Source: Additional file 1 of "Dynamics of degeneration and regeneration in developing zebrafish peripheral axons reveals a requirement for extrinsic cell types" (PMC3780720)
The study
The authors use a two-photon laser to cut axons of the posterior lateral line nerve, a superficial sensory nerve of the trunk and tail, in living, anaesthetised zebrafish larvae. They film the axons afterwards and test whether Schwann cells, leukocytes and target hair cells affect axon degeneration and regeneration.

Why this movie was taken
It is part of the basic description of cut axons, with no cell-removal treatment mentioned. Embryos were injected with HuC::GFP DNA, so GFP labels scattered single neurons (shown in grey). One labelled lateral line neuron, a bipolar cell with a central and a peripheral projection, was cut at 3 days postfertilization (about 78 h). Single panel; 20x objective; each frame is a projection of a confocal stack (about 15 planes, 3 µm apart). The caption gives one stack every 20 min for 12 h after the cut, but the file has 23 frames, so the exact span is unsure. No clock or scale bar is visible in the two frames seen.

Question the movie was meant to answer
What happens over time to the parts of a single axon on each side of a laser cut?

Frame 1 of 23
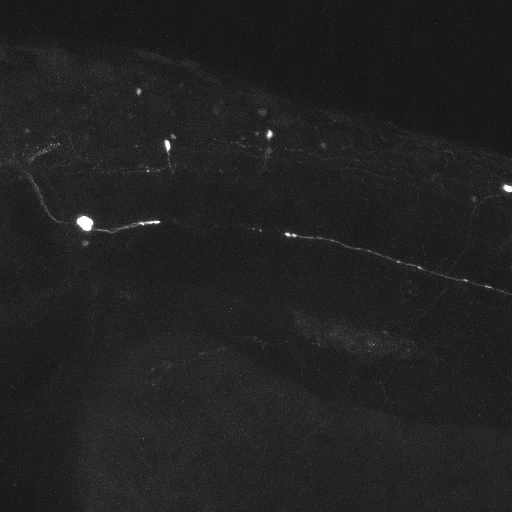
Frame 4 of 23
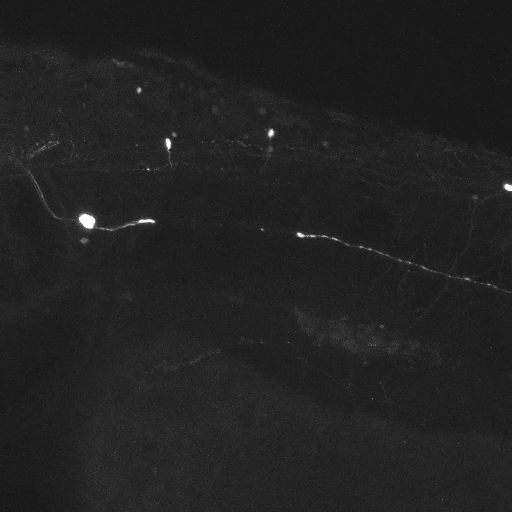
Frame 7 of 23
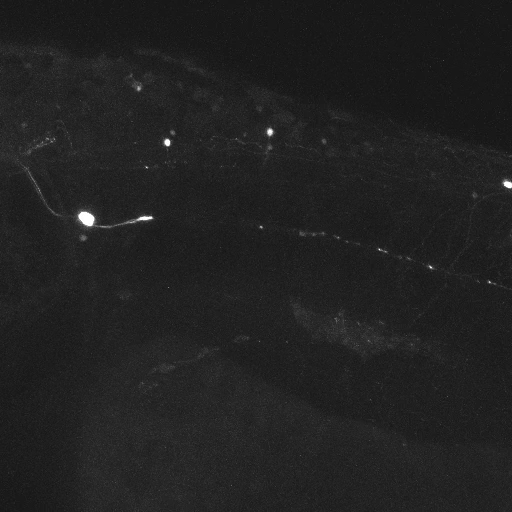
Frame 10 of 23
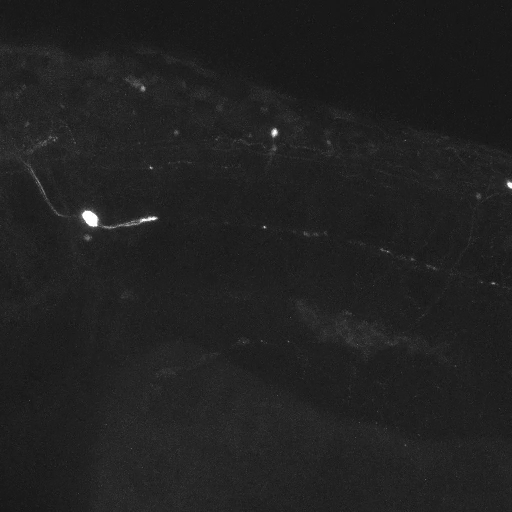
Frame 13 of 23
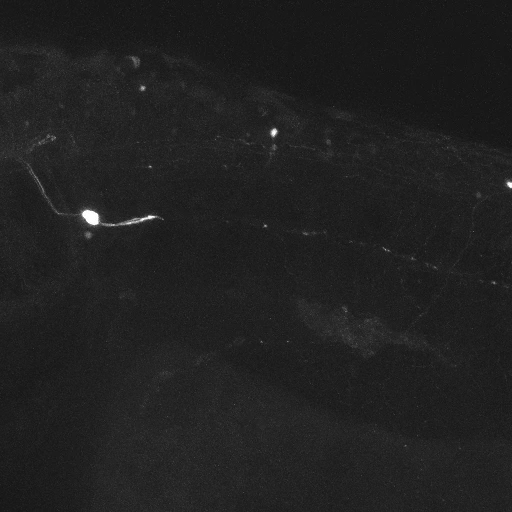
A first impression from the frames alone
Isolated axon breaks up tailward first, and the end beside the cut survives longest. Seen: the fibre is continuous in frame 4. In frames 5-6 it is beaded and broken toward the tail, while the stretch and bulb beside the cut stay bright. That last stretch loses most of its GFP by frame 7. Known: Wallerian break-up follows a lag, and its direction varies with lesion type in mouse nerve. Inference: the injured end is not where execution starts. Resealing and early dieback may leave a locally thicker or better-supplied segment, or the thinner far end may run out of survival factors first. The order is known from another film of this study, so the open part is the cause.

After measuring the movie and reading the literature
Cut axon breaks tailward first, wound end last
After one fish sensory axon was cut, most of its visible detached part broke up first and the short piece beside the cut one or two frames later, a far-end-first order that the source paper already reports in six animals.

When an axon is cut, the part separated from its cell body stays whole for a time and then falls to pieces. The first reader noted that here the pieces form tailward first and the end beside the wound holds out longest. For this one axon that order is in the pixels, with limits. Its cause cannot be tested: no film opened reports calcium, NAD or membrane rupture, and none isolates a middle segment.

The detached fibre is nearly continuous in frames 3-4 and beaded along its whole visible length in frame 5, including beside the cut. In frame 6, 8 of 8 far stretches have weak points at 13-37% of their starting signal, against 55% or more in 3 of 3 stretches beside the cut, which break by frame 7. The late patch is only 40-50 pixels long and one or two frames late. Varying bin size, bin position, threshold and alignment, 28 of 36 settings gave p<0.05, though the boundary was chosen after looking and the bins are not independent. Several bins go against the rule, and no smooth gradient exists. After frame 7 the wound end is among the dimmest parts, so it outlasts the rest in continuity, not in GFP.

Two of four other movies opened show the same broad order. In S4 the tailward part breaks near frame 31 and most of the rest near frame 60, from equal brightness. In S13 the far parts break a frame before the near-cut stretch, but its bulb dims early. S2 and S6 cannot test it.

Brightness may contribute: the near-cut part starts brighter and gains GFP before breaking. A matched pair and S4 argue that this is not the whole story, but the pair is single and imperfect.

The source paper reports the direction: distal regions fragmented first in six animals, with synchronous or jumping progress within segments, and it likens this to mouse crush injury. Additional file 3B pictures an intact cut end beside a broken stretch; 3A breaks almost at once, so a late cut-end block is not general. Figures 2, 3, 4 and 6 do not plot direction. Mouse axons show both directions, with transection running the other way.

This is a real, ordinary example of a result the paper already holds. The mechanism, which the authors call unknown, stays unknown.

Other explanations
1. Detection or calibre: the thicker, brighter near-cut part hides gaps longer. About 40% as a contributor, about 15% as the whole account. For: near-cut baselines 186, 126 and 86 against 53-120 further out, and GFP there rises before break-up. Against: one brightness-matched pair only (405-425 px, baseline 120, at 0.22 in frame 5; 315-330 px, baseline 126, still 1.06), weakened because the near stretch had brightened by then; onset does not correlate with starting brightness (p>0.3), a weak test with 14 bins; S4 halves match in brightness (179 and 176, then 173 and 169) yet break about 28 frames apart. 
2. Synchronous break-up blurred by coarse sampling: about 8% for this axon. For: 8 of 36 settings are not significant, and the paper shows synchronous segments. Against: broken and unbroken stretches in the same frame.
3. Phagocytic uptake explains the sudden frame-7 GFP loss beside the cut: about 35% for that loss, not for the order. For: a dim residue keeps the bead outline; the paper shows leukocytes on the degenerating nerve. Against: the paper finds leukocyte loss slows clearance, not fragmentation. No marker in this movie.
4. Focus, drift or bleaching: under 3%.

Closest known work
Nearest: PMC3780720, the source (opened in passages): same neuron, cut and direction, n = 6. Left over as new: only the short late patch at the cut end of this one movie, which Additional file 3B already pictures.
PMC549193 (opened in passages): single mouse axons degenerate anterogradely after transection, retrogradely after crush, with a sharp intact/fragmented boundary. Same: a retrograde order can occur. Differs: a clean cut there gives the opposite order.
PMC7957880 (review, opened in passages): zebrafish trigeminal axons described as fragmenting simultaneously; different neuron.
PMC6992705 (opened in passages): severed wild-type lateral line axons degrade within 8 h, Sarm1-dependent, calcium rise coinciding with fragmentation; no direction in the passages read.
PMC11581001 (preprint, opened in passages): spheroids shrink, break down or vanish uniformly under Schwann cell influence; bears on the sudden GFP loss, not direction.
PMC2811159 (not opened, abstract opening only): Nmnat2 depletion precedes degeneration; a possible cause, not tested here.

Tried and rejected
Smooth gradient of onset with position: not significant in any of 6 settings. Starting brightness as the sole rule: no correlation here and equal brightness in the two S4 halves, but not excluded for the near-cut patch. Absolute-threshold gap measure: dropped because it favours dim distal fibre. S2 and S6 as repeats: not testable. 'The bulb always survives': rejected, S13's bulb dims in frames 2-3. 'A late cut-end block is general': rejected by Additional file 3A.

